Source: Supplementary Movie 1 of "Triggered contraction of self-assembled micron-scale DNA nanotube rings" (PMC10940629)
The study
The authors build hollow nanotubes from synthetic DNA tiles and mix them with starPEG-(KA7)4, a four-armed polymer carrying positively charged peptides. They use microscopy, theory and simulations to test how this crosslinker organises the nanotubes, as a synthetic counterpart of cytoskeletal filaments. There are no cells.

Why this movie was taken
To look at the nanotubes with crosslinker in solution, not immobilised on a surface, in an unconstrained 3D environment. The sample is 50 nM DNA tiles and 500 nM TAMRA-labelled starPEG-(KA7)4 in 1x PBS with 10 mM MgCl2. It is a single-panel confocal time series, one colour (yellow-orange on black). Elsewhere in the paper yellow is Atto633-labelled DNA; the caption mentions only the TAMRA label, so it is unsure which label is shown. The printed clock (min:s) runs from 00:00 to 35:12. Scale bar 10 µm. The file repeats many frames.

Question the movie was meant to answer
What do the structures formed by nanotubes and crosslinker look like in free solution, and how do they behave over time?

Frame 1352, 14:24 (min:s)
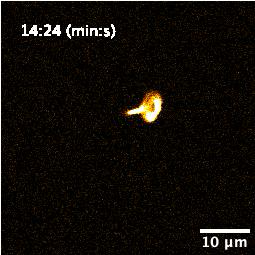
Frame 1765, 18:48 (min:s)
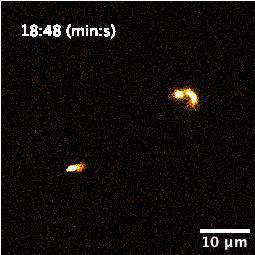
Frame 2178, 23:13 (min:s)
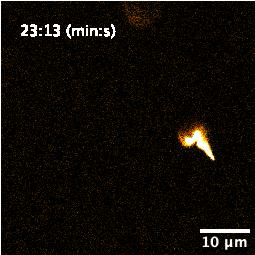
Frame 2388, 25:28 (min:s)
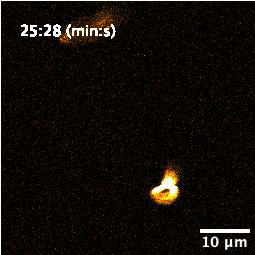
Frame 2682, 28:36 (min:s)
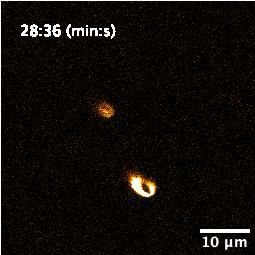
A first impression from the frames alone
The captured rod stands steeply out of the ring's plane for over 21 minutes instead of zipping along the wall. Seen: the rod is 6–7 µm long before capture and still projects about 5–6 µm at 23:13, 28:01 and 32:19. Edge-on views show T shapes (16:03, 32:07) or L shapes (26:06, 29:53), and the rod is usually missing when the ring lies nearly flat (21:07, 27:08). One rod fixed at one rim point and pointing roughly along the ring's normal gives both T and L shapes, depending on the viewing direction. Established: crosslinkers that bundle filaments usually gain most contacts from side-by-side overlap. Inference: the end contact is kinetically trapped, or the curved wall gives a straight, stiff rod little overlap, so a second assembly state exists: a ring carrying a spike. Hierarchical joining of finished structures is not mentioned in the background.

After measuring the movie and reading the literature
DNA ring keeps a captured rod standing upright
In one film, one freely tumbling ring of DNA nanotubes catches a stiff rod by its end and the rod stays steeply out of the ring's plane for about 21 minutes without lying down, but about 8 minutes in a second short piece probably joins at the base, so only the first 8 minutes show a lone end contact.

No 3D images and no second particle exist in this material, so cause and generality are untested. What follows concerns one particle in one film.

A closed ring of DNA nanotubes drifts freely. At 13:37-13:41 a straight bundle about 6 µm long meets its rim, and from then on the two tumble together. The reported observation holds. Over five successive periods (311 usable frames) the greatest extent stays 8.4-9.0 µm, against at most 5.8 µm for the ring in the 6 frames before capture, and the fitted projecting length stays 5-6 µm. The rod neither shortens nor lies down.

Because each frame is one optical section of a tumbling object, T and L shapes alone cannot give the angle. I compared the frames with rendered ring-plus-rod models in all orientations. A rod in the ring plane fits worse than one 50-70° out of it and leaning along the rim; the exact normal is slightly worse. The same fit recovers known synthetic angles, so a flat rod would have been found. The per-frame spread is wider than for a rigid synthetic object, so the joint may rock over a limited range.

The first reader missed one thing. A short second object wanders in (frames 1945-1999), and from about 21:38 the rod base shows a triangle, Y or knob. Adding a strut to the model does not help before this time and helps afterwards, with a change point at frame 2029 that 0 of 1000 permutations matched; synthetic controls behave as expected. Against it, images with two holes did not become more common, the strut's position is not fixed and the angle spread did not narrow. The likely reading is that a second short bundle was captured; that it braces the rod is not shown. "Over 21 minutes on an end contact" should read "about 8 minutes on an end contact, then about 13 minutes with a more complex joint".

Why the rod does not zip is inference: bending a straight bundle round a small ring is costly, or crosslinks slide too slowly. Trapped and stable states are not separated.

The paper says rings recruit prebundled nanotubes, its simulation ends with a tailed ring, and its stills show rings with tails and spikes. Hierarchical joining is therefore not new. Live end capture, the steep angle and its persistence were not found in the passages and figures checked. Those formation simulations used reduced stiffness, which may favour wrapping. Arrest of unmerged bundles is known in theory for crowded actin; mobile crosslinkers increase overlap. A modest new case of a known kind.

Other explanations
1) Rod lies along the wall or in the ring plane. Against: in-plane models fit worse in both periods; the projecting length does not shrink. About 3%.

2) Hinge, steep only on average. For: low-angle frames 4 of 53 before and 12 of 85 after, more than the 1 of 71 of a rigid synthetic. Against: fewer than the 36 of 140 of a synthetic hinge spanning 15-90°. A limited hinge is about 45%.

3) Stable second state rather than a trap. For: bending a thick bundle costs energy. Against: nothing decisive; 21 minutes of one particle cannot show either. About 25%.

4) Independent objects overlapping in projection. Against: the projection reappears in about 137 of 311 frames, spread over all five periods, while the particle drifts and tumbles. Below 1%.

5) The change after 2029 is the rod base splaying into two legs, not a new bundle. For: bundles have loose ends in the paper. Against: timing with the approaching object. A direct fit of a splayed base against a strut was not run, nor was added intensity measured (the display is saturated). About 20%.

6) Focus or saturation artefact. Against: 0 of 6 ring frames just before capture show the spike; synthetic no-strut data give no strut gain. Below 3% for the rod, somewhat higher for the strut.

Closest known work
Nearest: PMC10940629 (source, opened). Same particles; bundle recruitment and tailed rings appear in simulation and in still images. Left as new: a live end capture in free solution, the steep angle, its persistence and the later change at the base, for one particle.

PMC12532283 (passages opened): DNA nanotubes condensed by polyamines sort into individual tubes, bundles and rings. No ring-with-rod composite was found in the passages returned.

PMC5187503 (passages opened): theory of bundles merging and kinetic arrest by steric blocking in actin networks. Same idea of unmerged rods; differs because arrest there needs many entangled neighbours, whereas here one pair stays unmerged for 8 minutes.

PMC8319318 (passages opened): anillin slides partly overlapping actin filaments to increase overlap; the contrast case.

Searches 19, 20, 22, 36, 37 gave no title or abstract describing a ring carrying a standing rod.

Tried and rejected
Rod in the ring plane, and rod leaning across the ring: fit worse. Exact normal: slightly worse than 55-70°. Shrinking projecting length: no trend. Counting image holes to find the triangle went against the strut (8 of 111 frames before, 4 of 200 after); it is a weak test because holes merge or saturate, and it was not checked on synthetic data. Stiffening of the joint after 2029: not supported, the angle spread is not narrower. An earlier longest-dimension measurement of the whole film was spoilt by the printed clock and redone with it masked. Rigid versus limited hinge: not separable. The simulation movies contain no free bundle to capture.

